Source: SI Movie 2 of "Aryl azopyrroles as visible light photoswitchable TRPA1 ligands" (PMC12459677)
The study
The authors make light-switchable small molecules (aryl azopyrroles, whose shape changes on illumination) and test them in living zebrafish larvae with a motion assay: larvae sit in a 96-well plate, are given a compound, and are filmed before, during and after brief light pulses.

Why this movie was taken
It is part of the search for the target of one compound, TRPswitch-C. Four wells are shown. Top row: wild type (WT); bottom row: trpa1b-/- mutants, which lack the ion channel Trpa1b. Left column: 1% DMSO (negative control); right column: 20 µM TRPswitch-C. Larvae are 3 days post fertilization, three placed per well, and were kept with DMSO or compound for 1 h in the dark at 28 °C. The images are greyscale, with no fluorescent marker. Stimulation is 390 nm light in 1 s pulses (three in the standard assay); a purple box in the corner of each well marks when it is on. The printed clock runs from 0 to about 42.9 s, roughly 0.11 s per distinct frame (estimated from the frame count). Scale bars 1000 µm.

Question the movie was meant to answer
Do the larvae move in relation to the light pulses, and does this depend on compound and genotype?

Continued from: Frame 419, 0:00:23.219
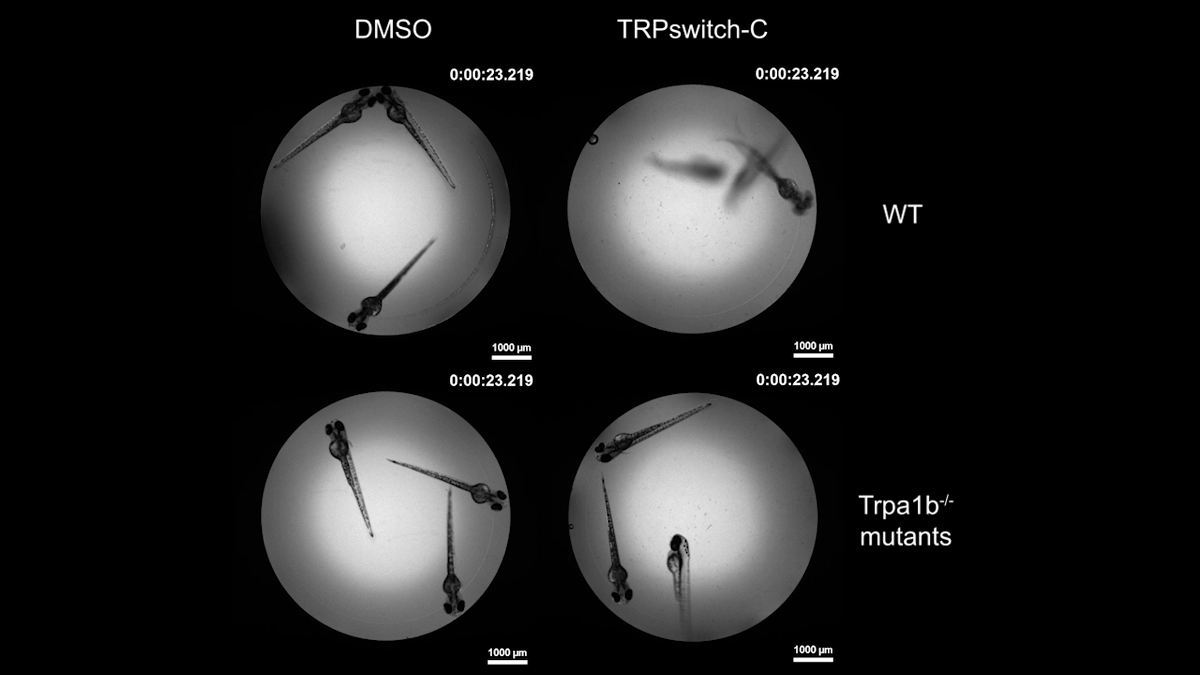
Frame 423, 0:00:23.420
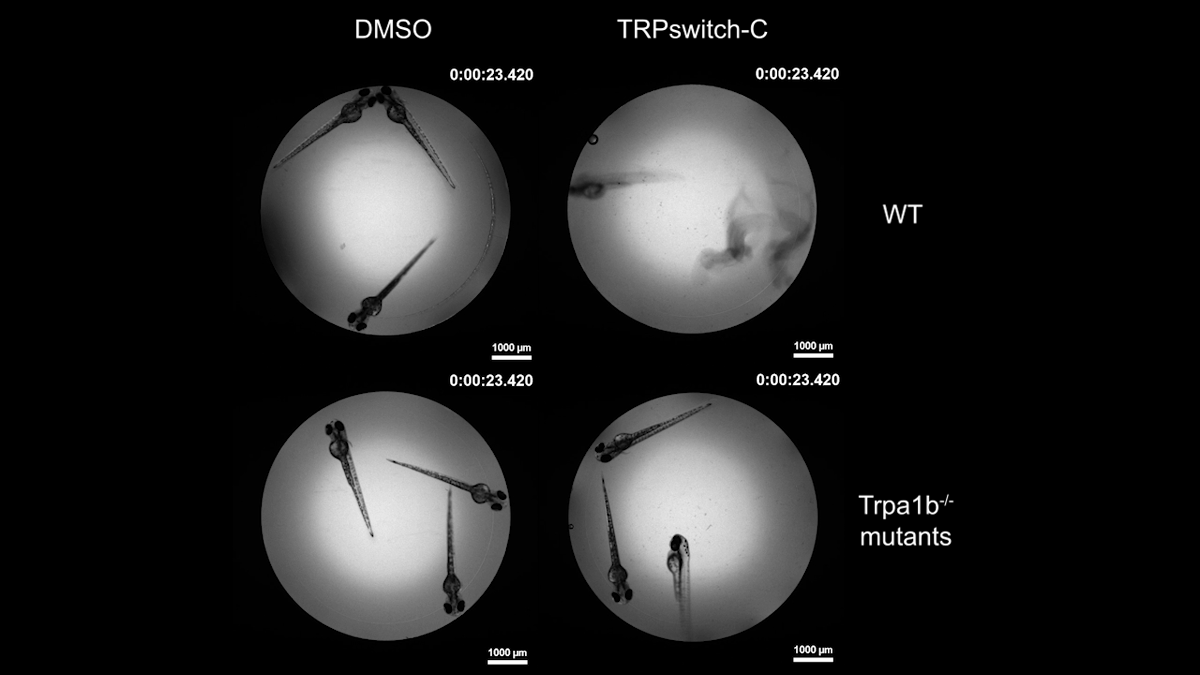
The wild-type TRPswitch-C larvae are still swimming vigorously at least 1.4 s after the second pulse, so my suggestion that travel was slowing was premature. Within 0.1 s one larva crosses at least 2 mm, roughly 20 mm/s or more, toward the opposite wall. By 23.42 s its head is at that wall and its trunk is nearly straight, perhaps in a brief glide between tail beats.

The other two are at the wall at 23.32 s, their tails swept into several faint traces within one exposure, as expected from rapid alternating contractions. They then bend sharply and point their heads away from where they had faced. Contact with the wall or with each other probably triggers or steers these turns through touch neurons, adding to any continuing Trpa1b drive.

Treated mutants and both DMSO groups do not move, so this vigorous dark-phase swimming remains confined to larvae with both drug and channel.

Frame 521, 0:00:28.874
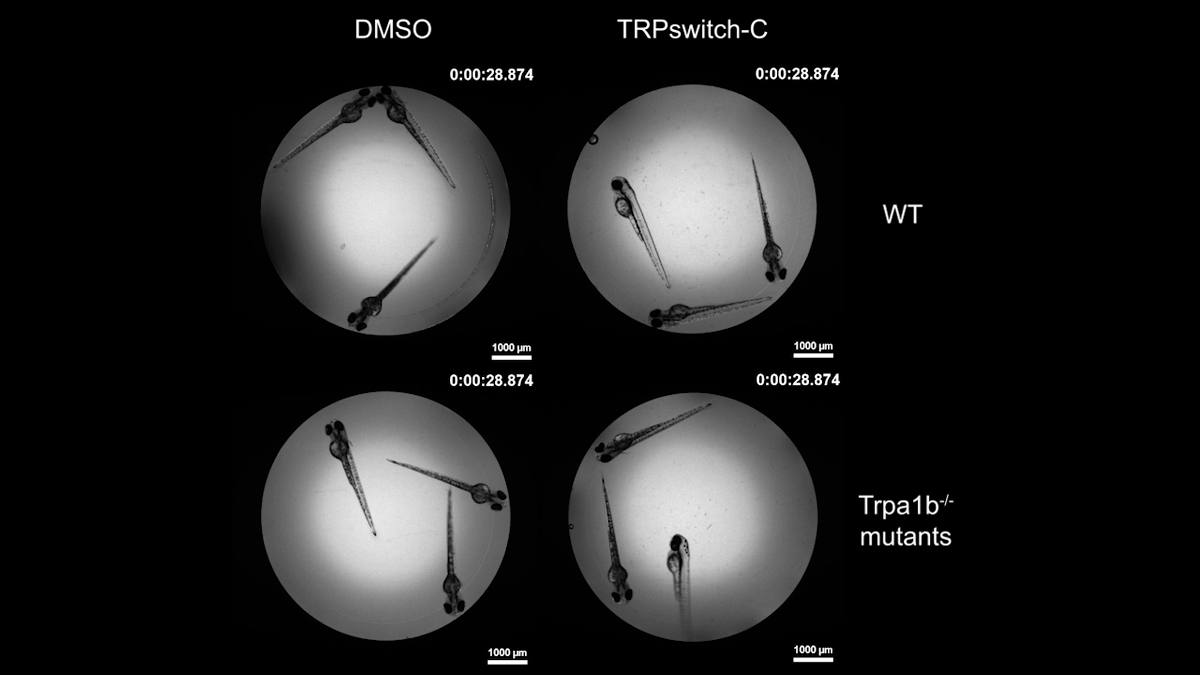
The wild-type TRPswitch-C larvae switch from vigorous swimming back to rest, so the second response also ends without any further pulse. One comes to rest on its side by about 24.1–24.2 s. The other two are still smeared at the far rim at 24.42 s, reach their resting places by 24.57 s, and then only sink slowly into focus, with no tail beat, by 25.3 s. All hold their places through 28.87 s. Swimming therefore outlasts this pulse by about 2.4–2.7 s, compared with about 4.4 s after the first.

The shorter bout could reflect partial Trpa1b desensitisation or circuit fatigue, or less mutual disturbance after a synchronous start, but with three larvae it may be chance. Stopping probably follows loss of the switched compound, through thermal relaxation or back-switching by the imaging light, until sensory drive falls below each larva's threshold. The natural end of a burst-swimming episode, which lasts a few seconds at this age (PMC7029186), could also set the time.

Treated mutants and both DMSO groups keep their positions. A third pulse would test whether the quiet larvae remain excitable.

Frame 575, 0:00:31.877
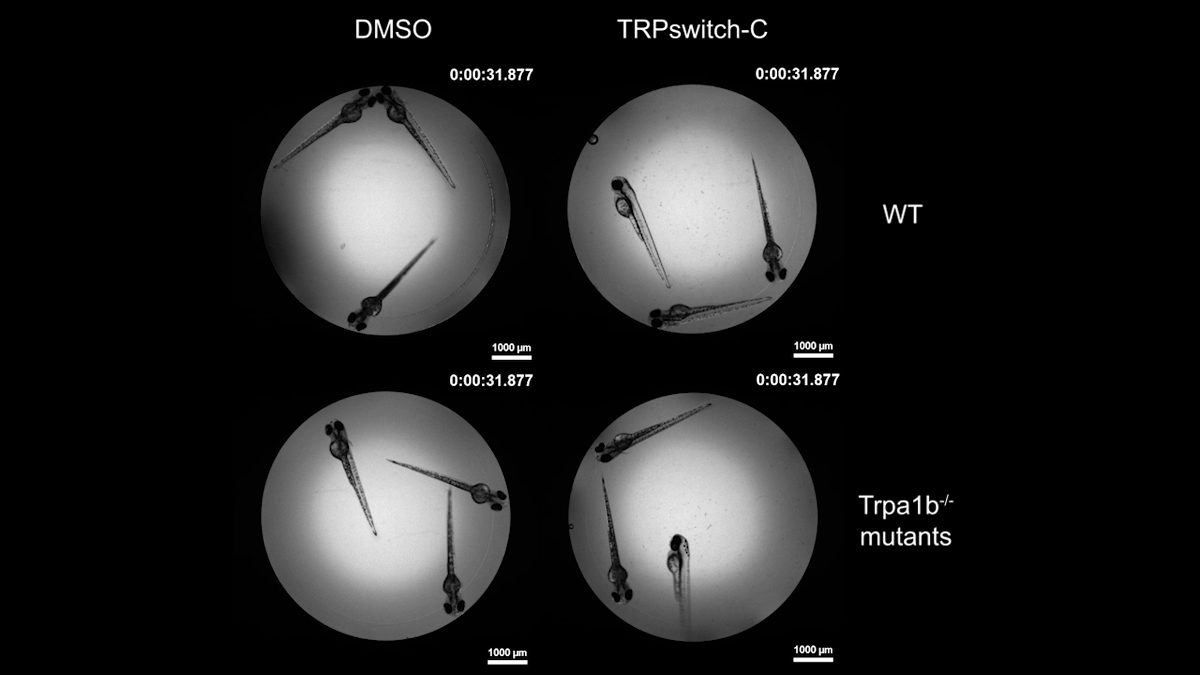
The larvae in all four wells stay at rest for these three seconds with no 390 nm light, each keeping its place, heading and trunk posture. The wild-type TRPswitch-C larvae have now been quiet for about 7 s since the second bout ended, and none has restarted. Any switched compound left over from two pulses is therefore probably holding too few Trpa1b channels open to bring the motor circuits to threshold, so the drive does not visibly build up from pulse to pulse.

The quiet alone cannot separate loss of switched compound from channel desensitisation or circuit fatigue, since all three would leave the muscle silent. One wild-type larva still lies on its side without righting itself, which fits passive rest before swim-bladder inflation. The DMSO mutants show no further spontaneous bout, so all groups share a similar still baseline against which another pulse could be judged.

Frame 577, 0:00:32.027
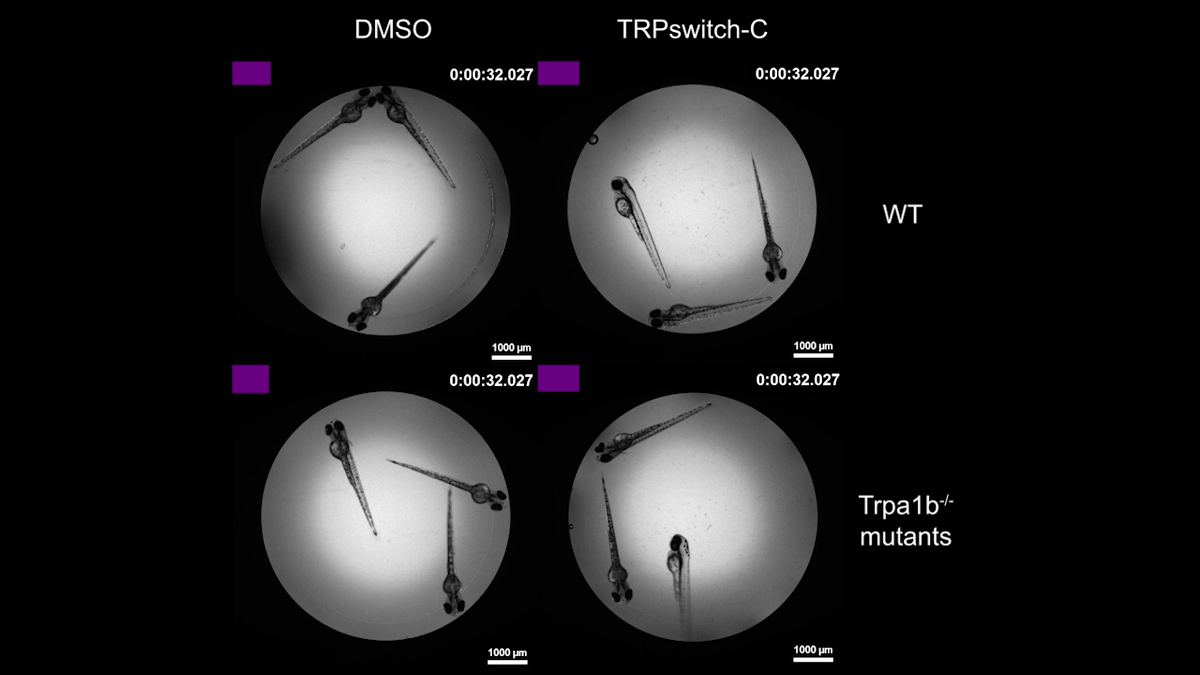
The third 390 nm pulse now reaches larvae at rest, and none has yet responded. Every larva keeps its heading and trunk posture across the onset, including the wild-type TRPswitch-C larvae, which bolted only after more than half a second of light in the first two pulses.

The light came on within these 0.15 s, so the start of this pulse is tightly bounded. From other work, touch escapes begin within tens of milliseconds, but the light may have been on for less time than that, so this frame cannot exclude a fast response. The earlier delays make stillness here expected: switched compound probably has to build up again before enough Trpa1b channels open to fire sensory neurons. Renewed swimming would show that those neurons and motor circuits remain excitable after two bouts. The quiet DMSO and mutant larvae are not yet informative about this pulse; the wild-type DMSO twitches came 0.1–0.45 s after onset.

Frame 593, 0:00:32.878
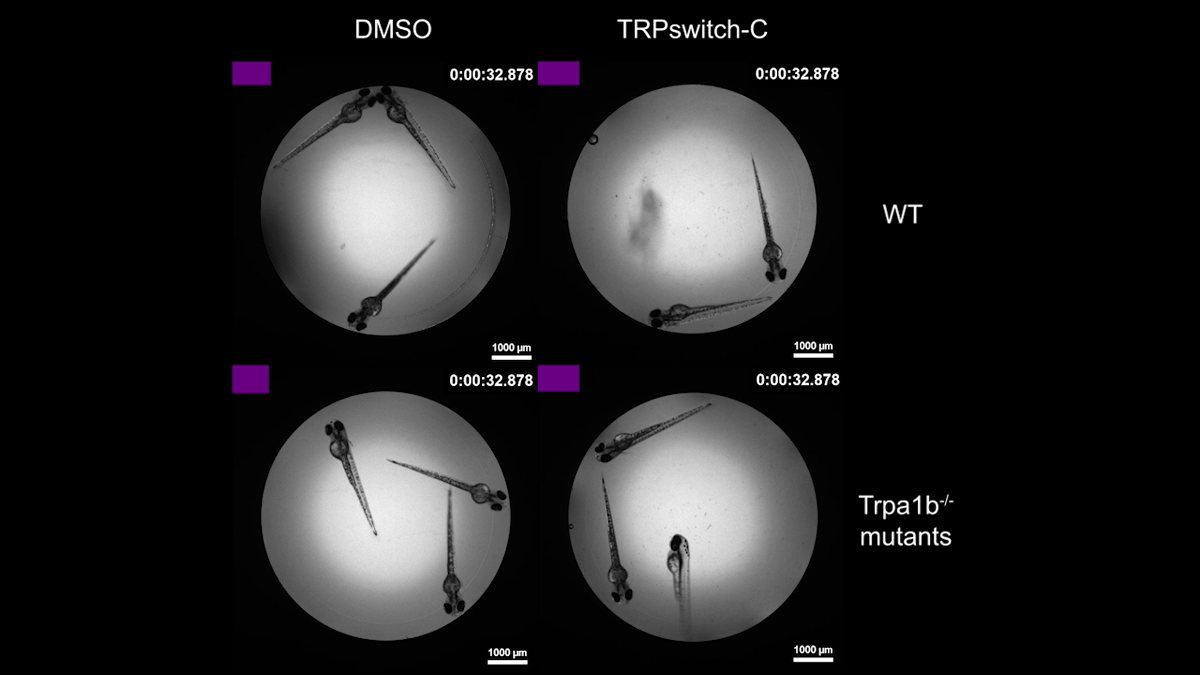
The third pulse makes one wild-type TRPswitch-C larva bolt, so its sensory and motor circuits remain excitable after two bouts. This is the larva that lay on its side, so that posture was rest, not paralysis. It is sharp and still through 32.78 s, but by 32.88 s only a blurred smear shorter than its body remains, probably a strong bend or turn that also lifted it out of focus.

The light is still on, so this response, like the earlier ones, does not need light offset. With onset at 31.88–32.03 s the delay is about 0.75–1.0 s, matching the second pulse and far longer than a touch escape. Switched compound probably has to build up before enough Trpa1b channels open.

Its two neighbours have not moved, and it lay clear of them, so contact is an unlikely trigger. Thresholds or local compound levels may differ between larvae. Treated mutants and both DMSO groups stay still. The wild-type DMSO larvae make no tail flick this time, so any response of theirs to light alone is inconsistent.

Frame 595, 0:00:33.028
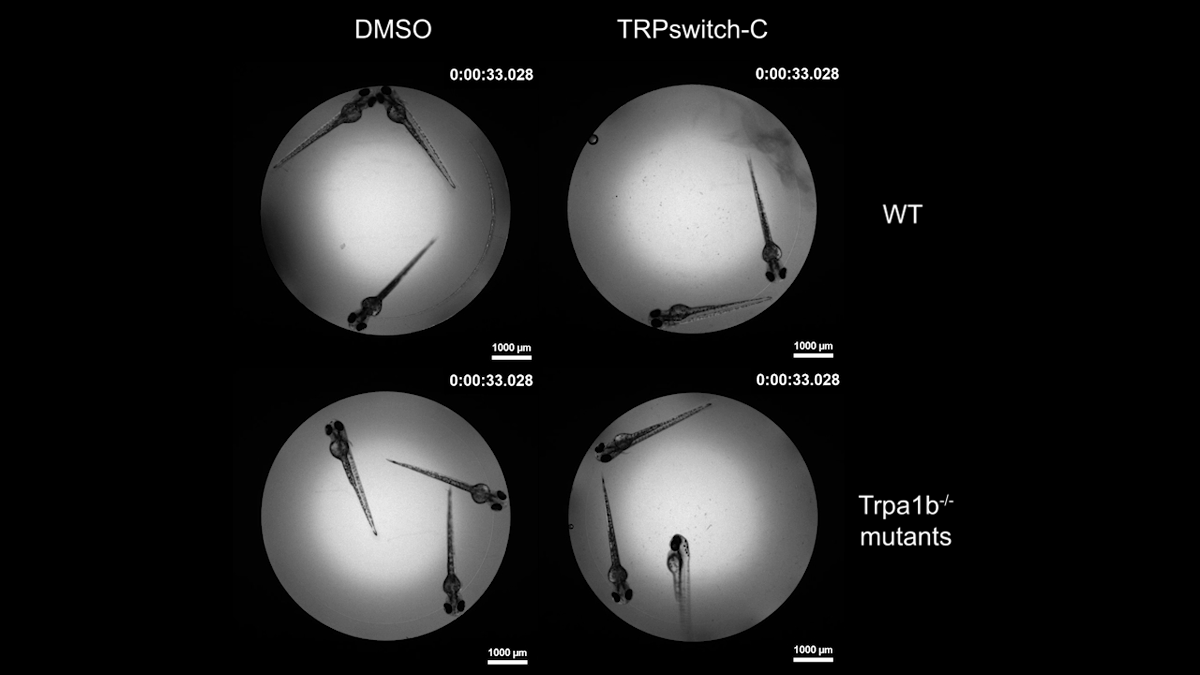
The responding wild-type TRPswitch-C larva turns its first movement into a fast swim, so its spinal circuits are now producing sustained thrust. In 0.15 s its blurred body travels about 3.5 mm to the opposite wall, roughly 23 mm/s. Its smear there is broad and many-stranded, as expected if the tail beats several times during one exposure.

The light goes off within this interval, yet its two neighbours have not swum. During the second pulse all three had started before the light ended, so recruitment now is slower or weaker. Partial Trpa1b desensitisation, neuronal fatigue or less switched compound could raise the effective threshold, but the first pulse also recruited one larva well before the others, so this may be ordinary variation. The nearer neighbour's tail tip blurs and shifts slightly while its head stays put, through the swimmer's wake, a touch or an incipient tail beat.

Both mutant groups have now stayed still through all three pulses, and the wild-type DMSO larvae made only two brief tail flicks, so light-evoked swimming has needed both drug and Trpa1b each time.

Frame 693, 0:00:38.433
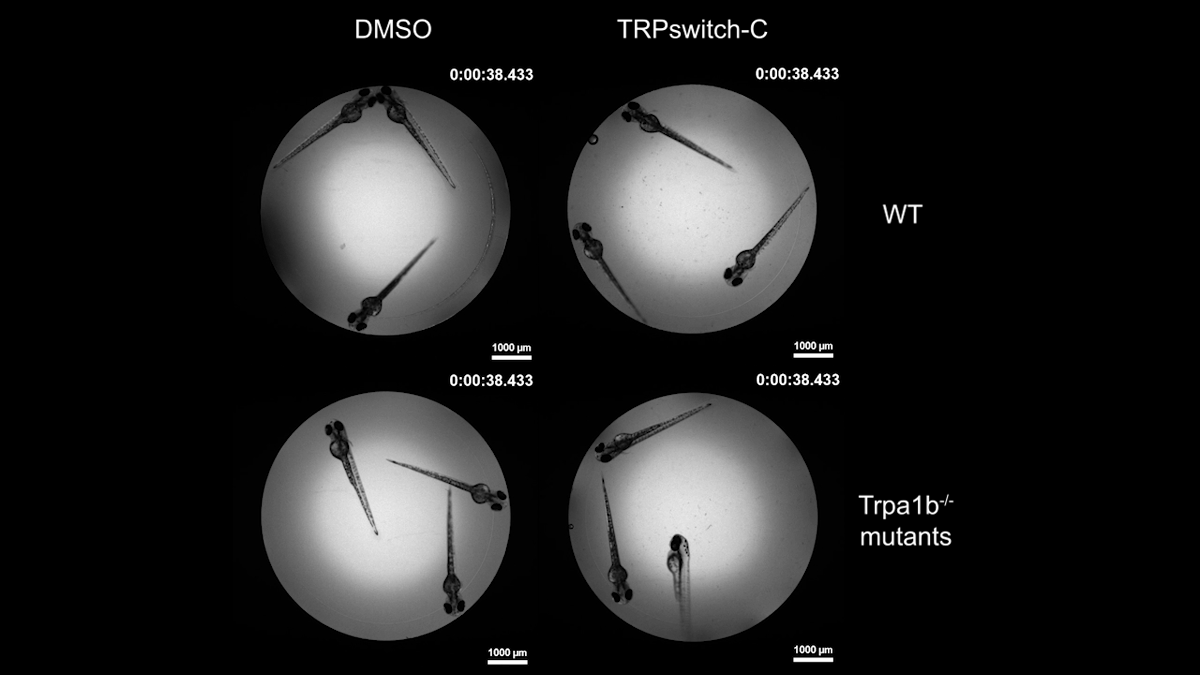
One wild-type TRPswitch-C larva carries the third response on after the light, disturbing its neighbours in turn, before all three rest. At 33.13 s it passes the nearer neighbour's head, which blurs and pivots slightly, then it circles the well and slows at the wall at 33.88 s. It hangs short and tilted near mid-well at about 34.2–34.4 s and bolts again by 34.58 s. At 34.78 s its smear lies across the body of the larva resting along the wall, which is gone one frame later, about 1.8–2.0 s after the light. Contact or wake is therefore the likeliest trigger of that late start, though lingering Trpa1b drive may have lowered its threshold. The pivoting neighbour turns further from 35.03 s and ends nearly 1 mm from where its head lay, through a weak bout or a push.

One tail beats in a fan until 35.78 s and is straight by 35.88 s; the larva at the opposite rim then only comes slowly into focus. Swimming thus outlasts this pulse by about 2.8–3.0 s, close to the second. This weakens the idea of progressive desensitisation or fatigue, and fits switched compound losing its effect each time. Treated mutants and both DMSO groups remain still.

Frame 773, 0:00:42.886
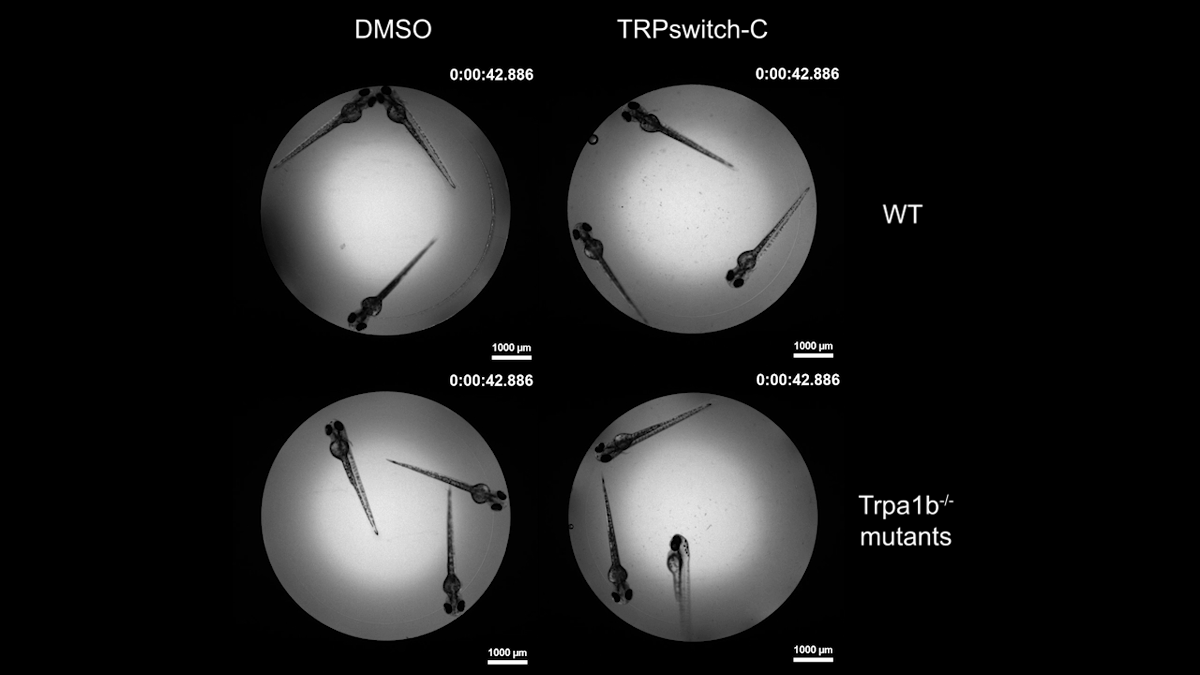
The larvae stay at rest in all four wells to the end of the movie, with no further 390 nm pulse. The wild-type TRPswitch-C larvae have now been quiet for about 7 s since their last tail beat. One drifts and rolls by only a few tens of micrometres, probably settling passively, because its trunk stays straight and shows no tail beat. Any switched compound that remains is therefore no longer driving the motor circuits above threshold.

Across three pulses, light evoked swimming only where compound and Trpa1b were both present, and rest returned each time, so the drive is repeatable and transient. The two tail flicks of wild-type DMSO larvae show that light alone may evoke a twitch, but not a swim here. This supports Trpa1b as necessary, but does not prove that switched TRPswitch-C binds it directly: a photoproduct, or reactive oxygen species made by the compound, as when staurosporine and UVA light activate TRPA1 (PMC12786046), could also open this irritant-sensitive channel. The treated mutants never swam here, so their motor capacity is inferred from the DMSO mutants. With three larvae per well, dose-response data and channel recordings would be needed to test direct action.

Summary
In wild-type larvae given TRPswitch-C, 390 nm light switches on a sensory-to-motor chain that drives swimming and then shuts down within seconds. Light probably changes the compound's shape and leads Trpa1b channels to open. Sensory neurons would then fire and excite hindbrain and spinal circuits, which make the trunk muscle contract alternately. Only the light and the movement are visible here.

All groups rested for the first 10 s. The first pulse, on by 10.01 s, set one treated wild-type larva swimming between 10.56 and 10.66 s. The others joined after the light, by 11.41 and 12.01 s, and vigorous swimming ended at about 15.4 s. The second pulse, on by 21.02 s, moved all three together at 21.77–21.87 s, and they stopped by 24.57 s. The third, on by 32.03 s, moved one larva at 32.78–32.88 s; it then probably set off or pushed the others. All had stopped by 35.88 s and stayed quiet to the end. The treated mutants never moved. Wild-type DMSO larvae never swam, but one flicked its tail at 10.21 s and another at 21.32 s. The DMSO mutants swam once, between pulses.

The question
The larvae do swim in relation to the pulses, and only when compound and Trpa1b are both present. The movie answers this clearly for these four wells. Treated wild-type larvae start swimming during all three pulses, after resting up to and beyond each light onset. Neither mutant group moves in any pulse, and wild-type DMSO larvae make only two tail flicks of about 0.1 mm or less, each within half a second of light onset.

It answers the target question only partly: Trpa1b is needed, but direct binding is not shown. With three larvae per well and one well per condition, reliability is unknown. Treated mutants never swam, so their motor capacity is inferred from the DMSO mutants' bout (17.3–18.7 s).

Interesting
1. Swimming starts slowly: 0.55–0.80 s into the first pulse and 0.75–1.0 s into the second and third. Optovin, another light-dependent Trpa1b ligand, moves larvae of this age within milliseconds (PMC5605526), so the circuits can react faster than this. Channel activation by TRPswitch-C may have to build up to a neuronal threshold, or the light may be weak. I am confident of the delay, but not its cause. Varying light intensity while imaging calcium in trigeminal and Rohon-Beard neurons would separate these.

2. Swimming outlasts the light by about 4.4, 2.4–2.7 and 2.8–3.0 s, then stops, yet the next pulse works again. Lingering switched compound could explain it, but burst-swimming episodes naturally last a few seconds at this age (PMC7029186), so a brief trigger might suffice. A back-switching flash just after the pulse, if a suitable wavelength exists, should shorten swimming if active compound sustains it. Channel recordings would measure closure directly.

3. Recruitment varies: all three larvae start together in the second pulse, but one leads in the first and third, and a late starter leaves just as the swimmer reaches it. Contact, individual thresholds or fatigue could contribute. Testing single larvae with repeated pulses would remove contact and reveal each larva's threshold.

4. The wild-type DMSO tail flicks hint that light alone may weakly excite some larvae. Two twitches are too few to tell this from chance, and none came in the third pulse. Many untreated wild-type and mutant larvae filmed faster would settle it.

